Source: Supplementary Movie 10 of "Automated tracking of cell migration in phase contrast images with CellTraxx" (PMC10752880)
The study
The authors present CellTraxx, free software that finds and follows unlabelled cells in phase contrast time-lapse images, and test it on several human cell lines and types of migration assay.

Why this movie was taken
It is one of a set testing the software on cell lines of different shape and speed. It shows PC-3 cells (from a bone metastasis of a human prostate adenocarcinoma), seeded sparsely on plastic in a 96-well plate for a random migration assay; no treatment is mentioned. Single panel, phase contrast, 10X objective, Incucyte S3; one image every 10 min for 10 h (61 frames). There is no fluorescent marker: the colours are drawn by the software. A coloured dot marks a cell that is part of a valid track, and the line behind it is the path followed so far; colours only tell tracks apart. Cells without a dot are not in a valid track at that time. Flat-field correction was used to even out the static background. The thin rectangle near the border is not explained, but is probably the analysis (crop) limit. Scale bar 100 µm.

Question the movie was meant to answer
How do the cells move over time, and how well do the software's dots and tracks follow them?

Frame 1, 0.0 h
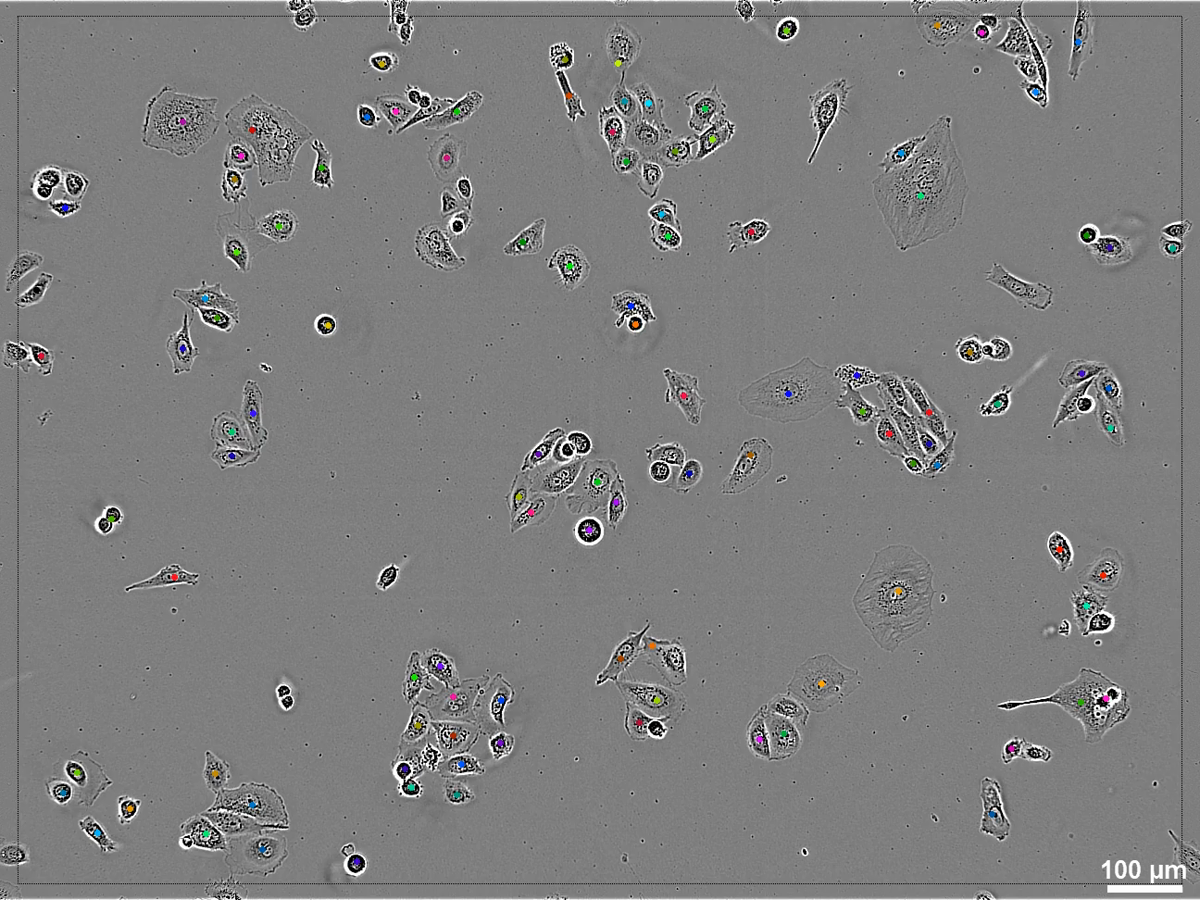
PC-3 cells are adherent, epithelial-derived tumour cells from a prostate cancer bone metastasis, here sparse on bare plastic with no treatment. From other work, such cells crawl by polymerising actin into a leading lamellipodium, gripping the substrate through integrin adhesions and pulling up the rear with actomyosin. With no imposed gradient or wound, each cell's direction should depend on its own polarity and on contact with neighbours. The movie asks how far and how persistently they travel, and whether software can follow them unlabelled.

The population starts out very mixed. Some cells are spread thin and very wide, probably polyploid or senescent-like giants; others are compact spindles or wedges, and one large cell draws out a long, narrow process that could be a retracting tail. Many sit in loose islands of a few to a dozen cells, touching but leaving gaps, which suggests weak cohesion or recent divisions. Scattered round, bright-rimmed cells are poorly spread: they may be mitotic, loosely attached or dying, and a single frame cannot separate these. Close round pairs could be new daughters.

No paths exist yet, so polarity can only be guessed from shape. Most cells carry a dot, but several clustered or rounded ones do not.

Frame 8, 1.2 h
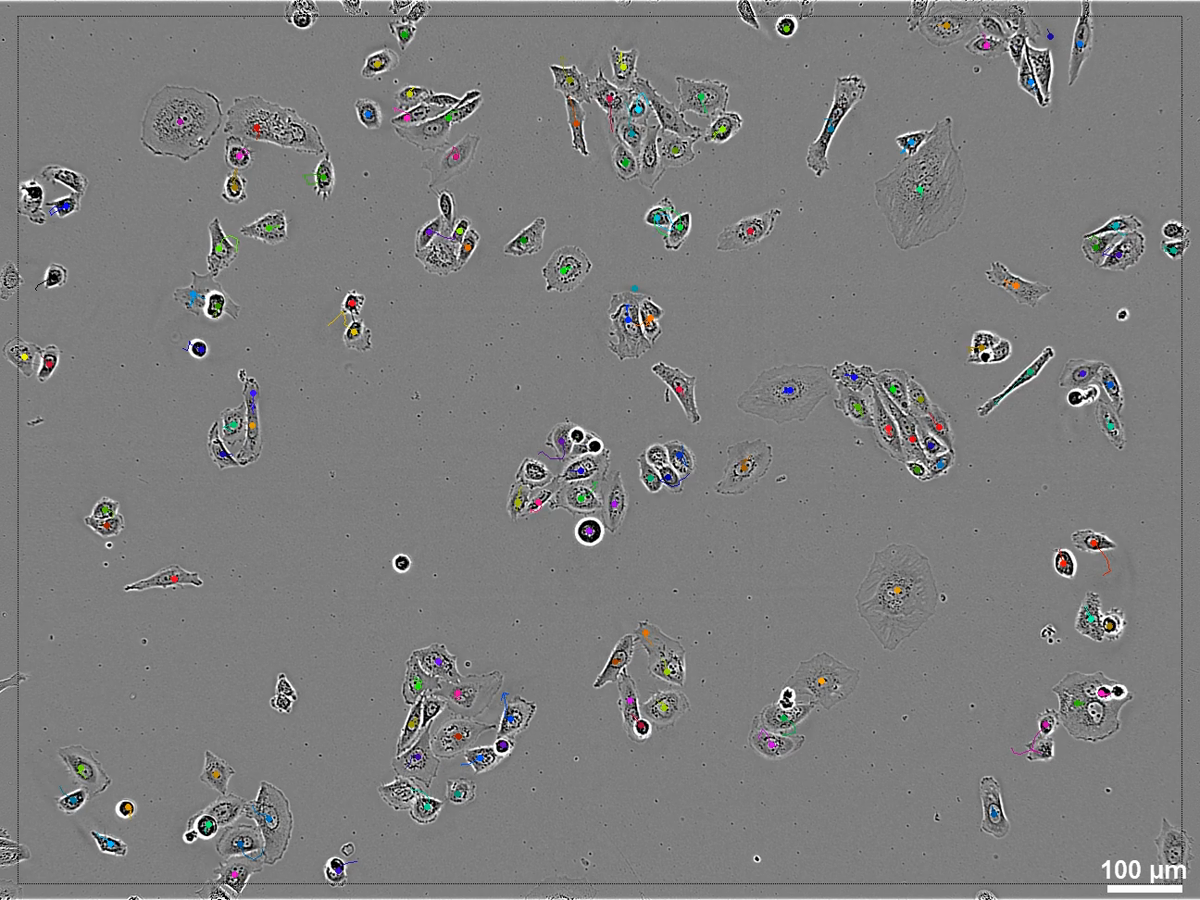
Several of the round cells prove to be dividing, which settles part of the earlier ambiguity. The isolated round cell in the upper left-centre splits by 0.7 h, and its daughters begin flattening by 1.0 h, probably as integrin adhesions reform and lamellipodia spread after mitosis. The round pair at the left also spreads into two adherent cells, as newborn daughters would. Other cells round up, perhaps entering mitosis, while the large sphere beneath the central island stays round and undivided, so it could be in a long mitosis, arrested, loosely attached or dying.

Crawling cells mostly remodel in place. The large cell at the right withdraws its long process between 0.7 and 0.8 h with little body displacement, supporting a retracting tail, probably driven by actomyosin. Two others stretch into long spindles. Of the giants, the upper-left lobed one pulls in its lower lobe by 0.7 h and stretches sideways instead, while the others barely move. Most paths are short; division and spreading also shift tracked centres, so not all displacement is crawling. A few dots sit off cell bodies.

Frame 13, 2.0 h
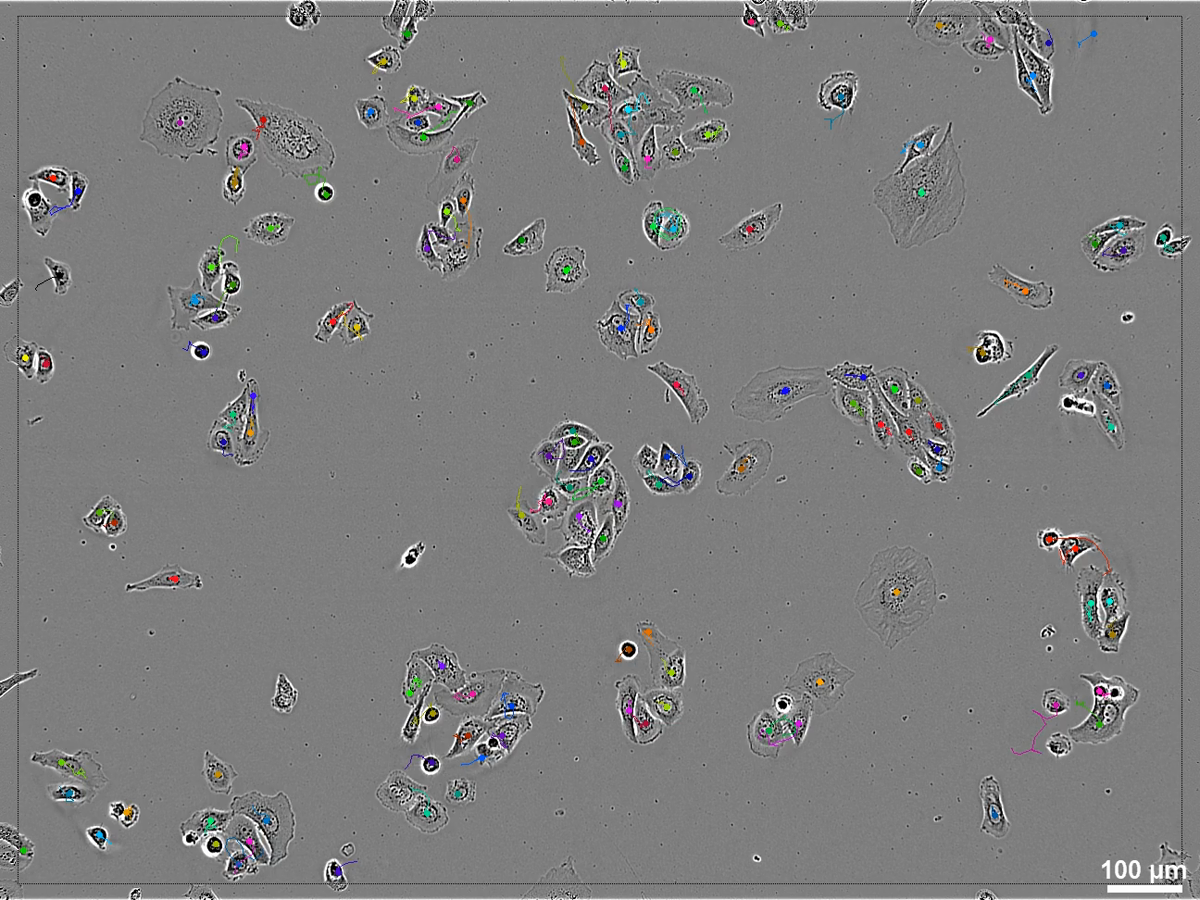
The large sphere beneath the central island was in mitosis, and an unusual one: at 1.3 h it cleaves in a single step into three bodies, two larger and one smaller, which flatten as three separate cells against the island from 1.7 h. A three-way split suggests a multipolar spindle, which is known to arise spontaneously and give viable progeny in other human cells (PMC13325660), although no spindle is visible here. The lone sphere left of that island splits in two by 1.5 h and is still poorly spread at 2.0 h.

Other cells go the opposite way. The cell below the giant at upper left lets go of it and becomes a smooth sphere by 1.8 h, and a spindle at lower centre rounds by 1.7 h. Cortical actomyosin tension and adhesion loss before mitosis would explain this, but detachment remains possible. The long spindle at upper right draws in its lower end and becomes compact.

True crawling is clearest in one cell climbing out of a small island behind a thin protrusion. The upper-left giant begins to draw in its left side, and its dot slides to the resulting point, so that path reports edge shape rather than movement of the body. The other giants stay put.

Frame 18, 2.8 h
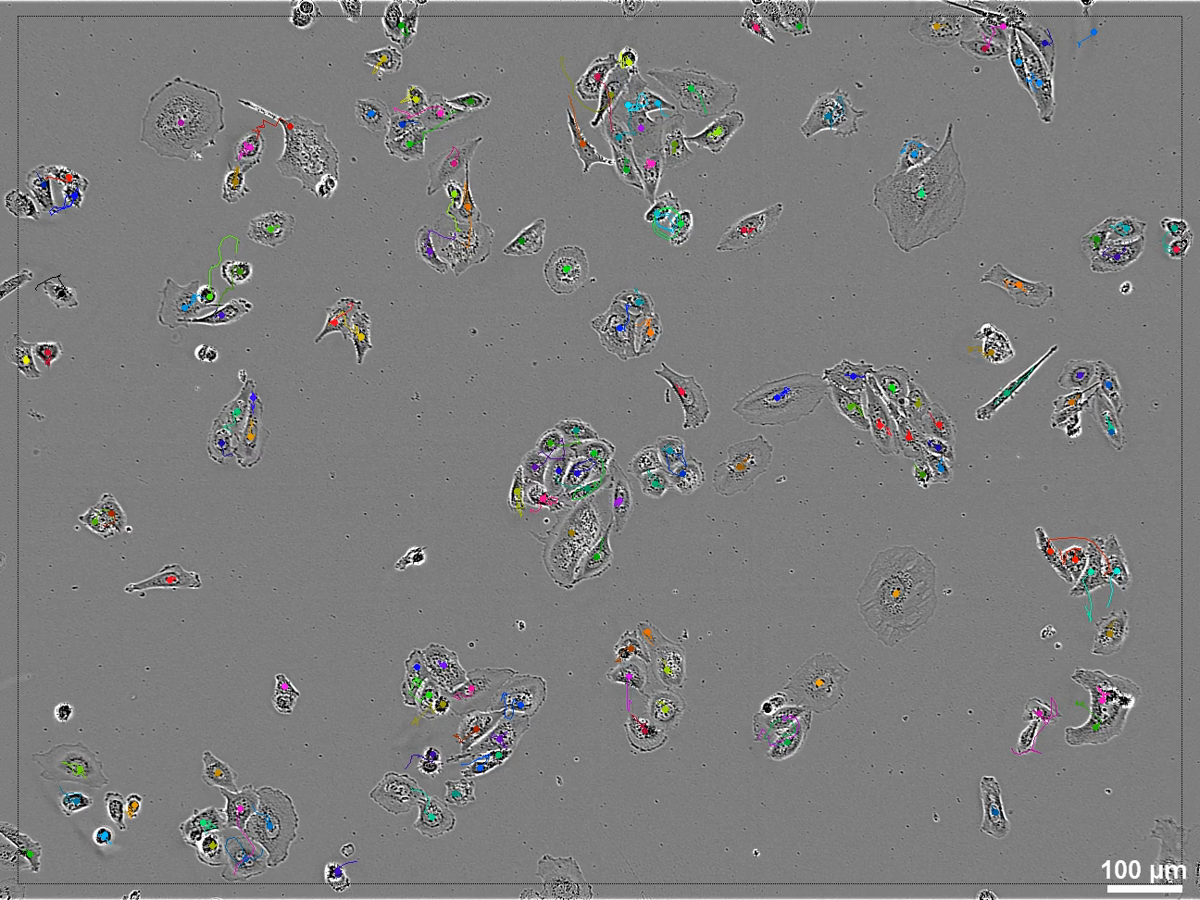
Division keeps turning over the population, and one division partly undoes itself. Beneath the central island, two of the three cells born from the large sphere lose the boundary between them: two outlines at 2.5 h become one broad granular cell by 2.8 h, while the third, smaller sister stays separate. Cytokinesis probably regressed or the sisters fused, which would make a polyploid giant; PC-3 sublines are known to contain multinucleate giants (PMC4633180). The cell that rounded beside the upper-left giant was in mitosis, not detaching: it cleaves by 2.7 h, about 50 min after becoming spherical. The lone sphere near the left islands splits by 2.8 h. Daughters at lower centre begin to spread within about 20 min, probably by rebuilding integrin adhesions. Both upper-left pairs have lost their dots, so division can end a track. New cells round up, including one atop the upper-central island.

The upper-left giant draws its left side into a narrow tail while its opposite edge advances little, suggesting actomyosin-driven rear retraction before real translocation. Its dot sits on the tail, not the body.

Two cells at far right move up to join neighbours, leaving a third behind, which fits weak, changeable cohesion. The cell climbing from the small island stretches, but its body stops advancing.

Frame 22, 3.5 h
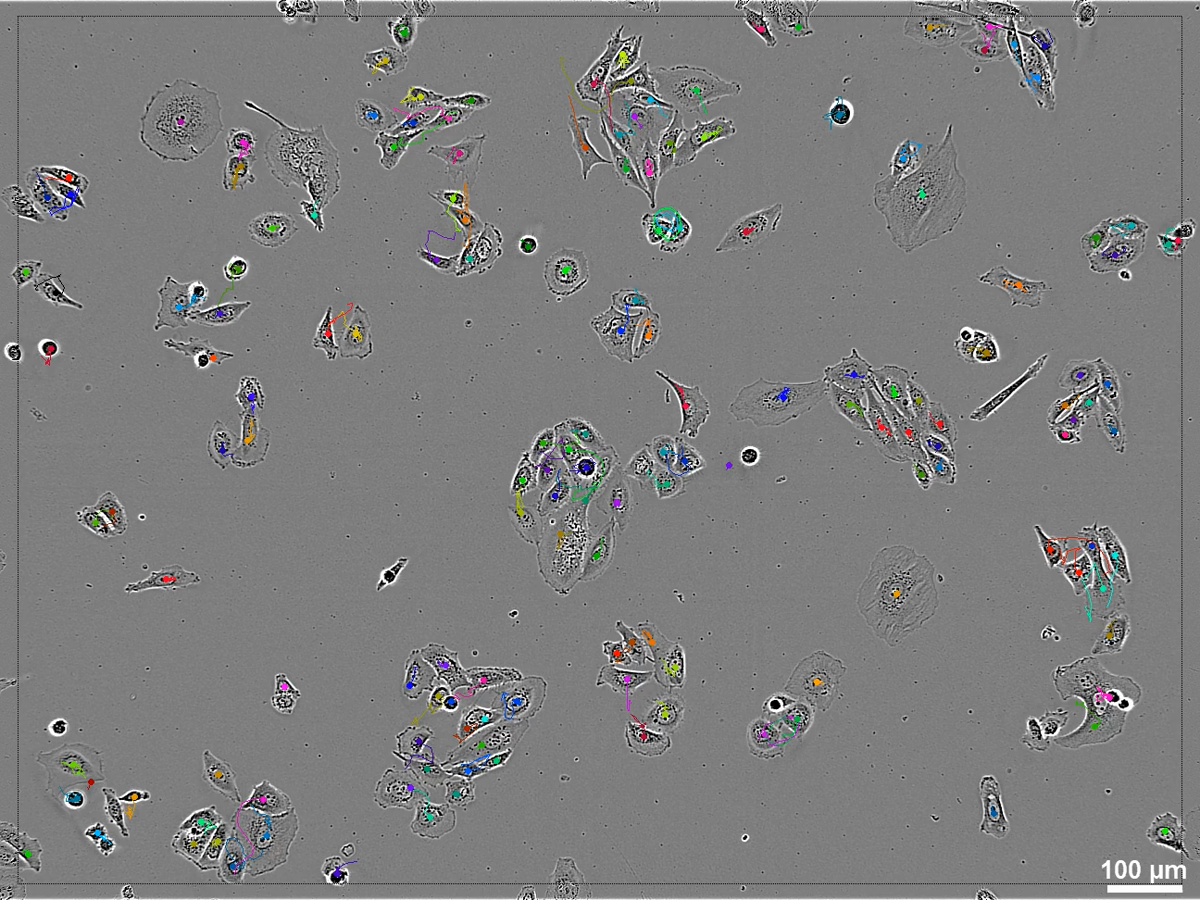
Many cells now pull in their spread margins and round up, probably entering mitosis, as most of the earlier spheres did. The star-shaped cell near the upper-right giant is a sphere by 3.3 h. The lone wedge at upper centre goes from flat to spherical within one 10-min step (by 3.3 h), which suggests rapid adhesion release and cortical tension. One cell in the central island rounds by 3.0 h without leaving its neighbours.

Respreading is slower and uneven. Of the lone pair at left, one daughter has flattened while its sister stays round; the giant's neighbours flatten along its edge by 3.5 h.

Two cells below the upper-central island spin around their shared contact: they have turned steadily in one direction, a little over two full turns since the start, so their circular paths record a real rotating doublet, probably with each cell pushing a lamella along the other. In a small cluster at left-centre one cell slides to the upper end by 3.3 h, where it takes over a misplaced dot, and leaves another behind across a gap, again suggesting weak cohesion.

The upper-left giant keeps its tail attached and hardly advances, so the expected translocation has not followed. It has lost its dot, and another dot sits on bare plastic beside a newly rounded cell.

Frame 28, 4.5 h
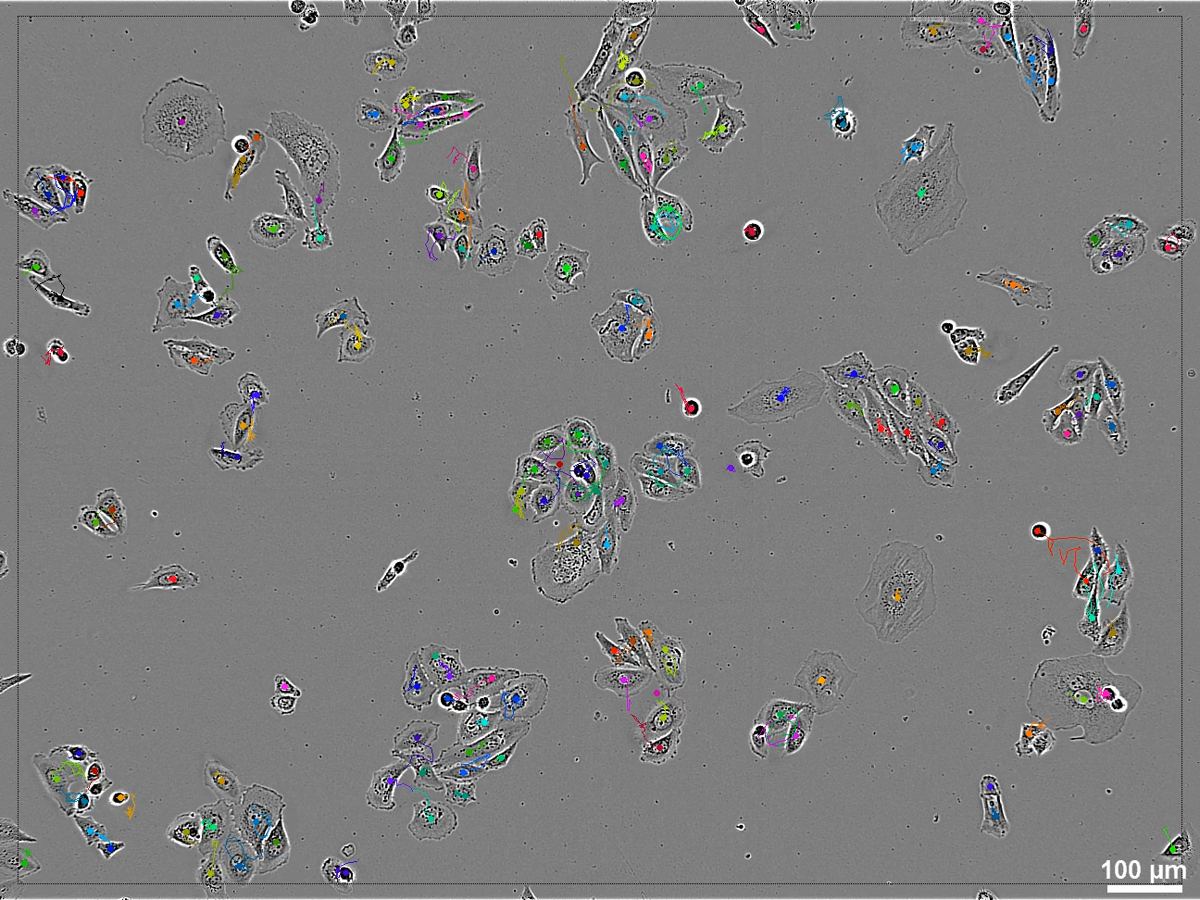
The upper-left giant finally frees its tail: the process is short but still attached at 4.0 h and gone by 4.2 h, probably as rear adhesions give way to actomyosin pull. The giant then elongates toward its small neighbours with only modest advance, so retraction still outpaces translocation. The large cell at lower right does the opposite, filling its concave margin with a broad lamella.

Rounding and division continue together. The isolated sphere at upper centre cleaves by 3.8 h and its daughters are flattening by 4.3 h, while the far-left sphere splits at about 4.3 h. Three spread cells (upper centre, above the central island, far right) each round within about 10 min, probably entering mitosis. Two other spheres, one right of the central island and one at upper right, put out a flat skirt from 4.2 to 4.5 h while a round body still sits on it. No furrow is visible from above, but a daughter flattening beneath its round sister would look like this, so a hidden division is at least as likely as leaving the rounded state undivided.

At left-centre, two neighbours curl around each other, another possible rotating doublet, and one loses its track. Angular path jumps at the far-right rounding cell include shape change, not just crawling.

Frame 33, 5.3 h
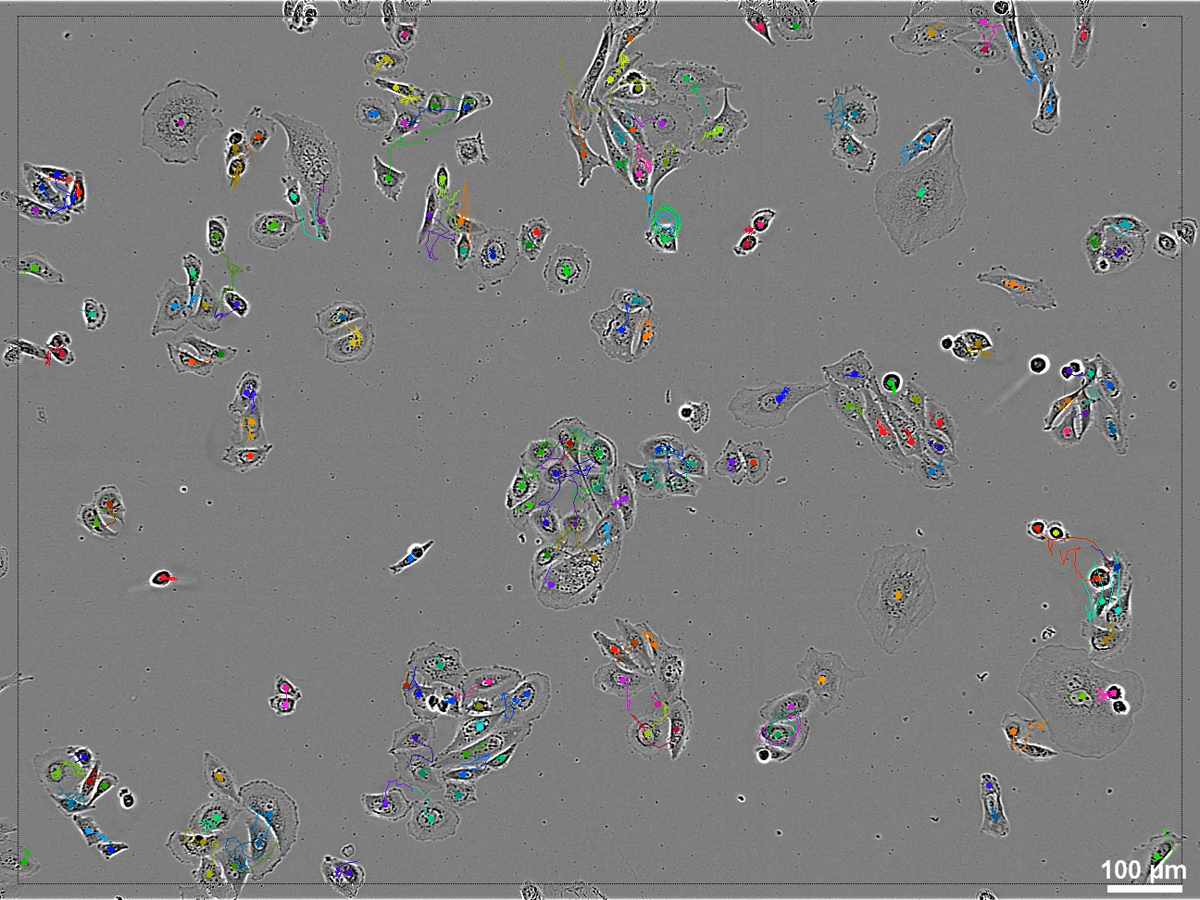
Division now dominates. The two spheres that were putting out flat skirts, right of the central island and at upper right, have each become two flattened cells, so their cleavage was hidden by one daughter spreading beneath its round sister. The lone sphere at upper centre elongates at 4.8 h and splits by 5.0 h, its daughters flattening while still close together. The far-right sphere also divides. Others enter the rounded state: the long spindle at right is spherical by 5.0 h, the lower-left one by 5.3 h. The faint streaks beside them come from the background correction and are not cell trails.

After nearly three turns the rotating doublet breaks up. One partner stretches toward the island above from 5.0 h and crawls into it, trailing a thin strand at 5.3 h on which its dot is left, while the other stays behind, so their adhesion was probably too weak to resist traction. The two daughters beside the upper-left giant also leave, crawling back along its flank; one joins the small cluster above by 5.3 h, roughly 80 µm from its place at 4.5 h, one of the clearer excursions so far. After its central round cell divides, the central island opens a gap as cells shift outward, again suggesting loose cohesion.

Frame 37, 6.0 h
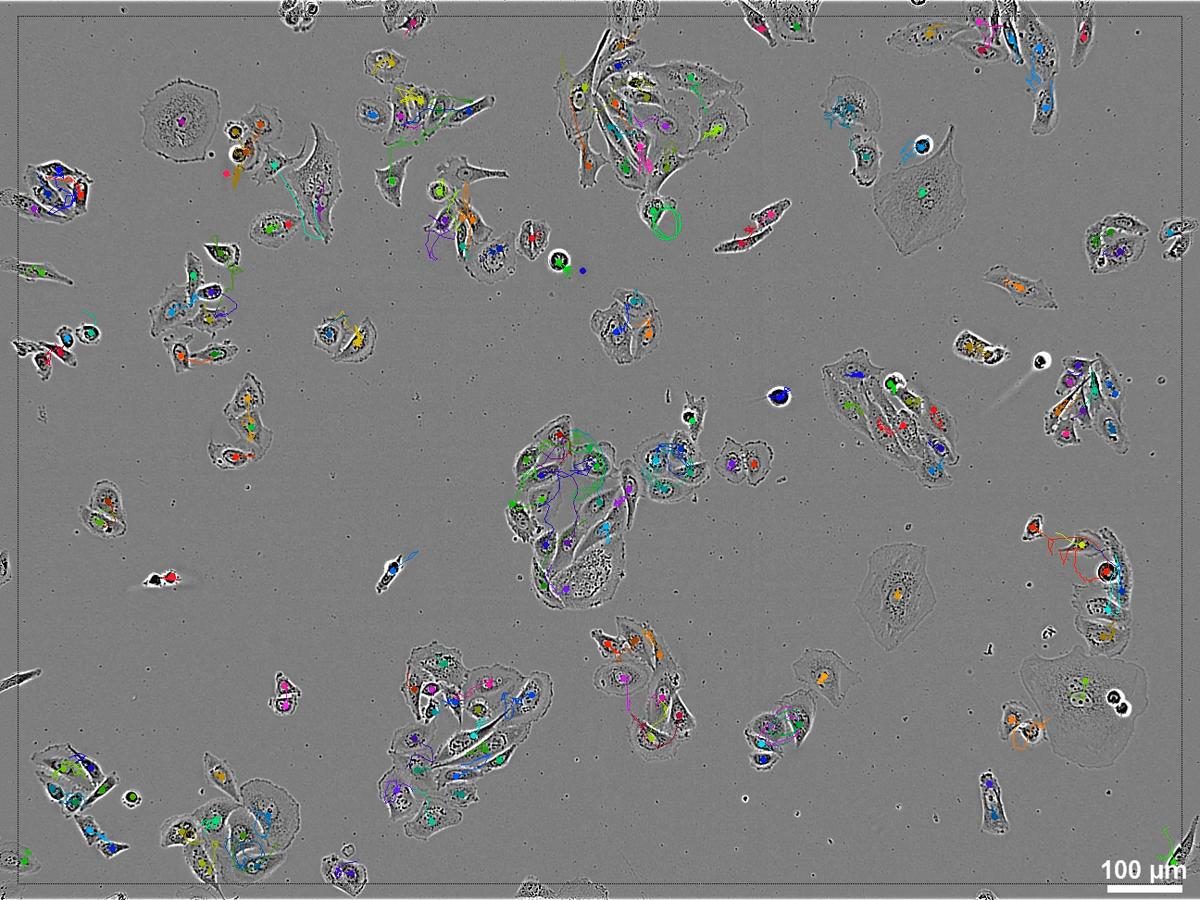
Contractile rounding is the strongest change, and the stages show in the cell beside the right-central island. This tethered cell narrows after 5.3 h, hangs on the island by a thin strand at 5.8 h and is a sphere at 6.0 h, so loss of spread area over about half an hour precedes a fast collapse, probably as adhesions fail under rising cortical tension. A spindle beside the upper-right giant and a flat cell at upper centre also round up by 5.8–6.0 h, plausibly entering mitosis.

The lower-left sphere divides by 5.8 h. The sphere rounded at 5.0 h has not visibly split and now looks smaller and brighter, so detachment or death is possible.

Respreading sisters behave differently: the upper-central pair stretches into end-to-end spindles, while at far right one daughter crawls to the island and its sister stays compact.

The lower-right doublet turns about a third of a turn, always in the same sense, and has made about two turns since the start, so this is a second real rotating pair. The gap in the central island widens.

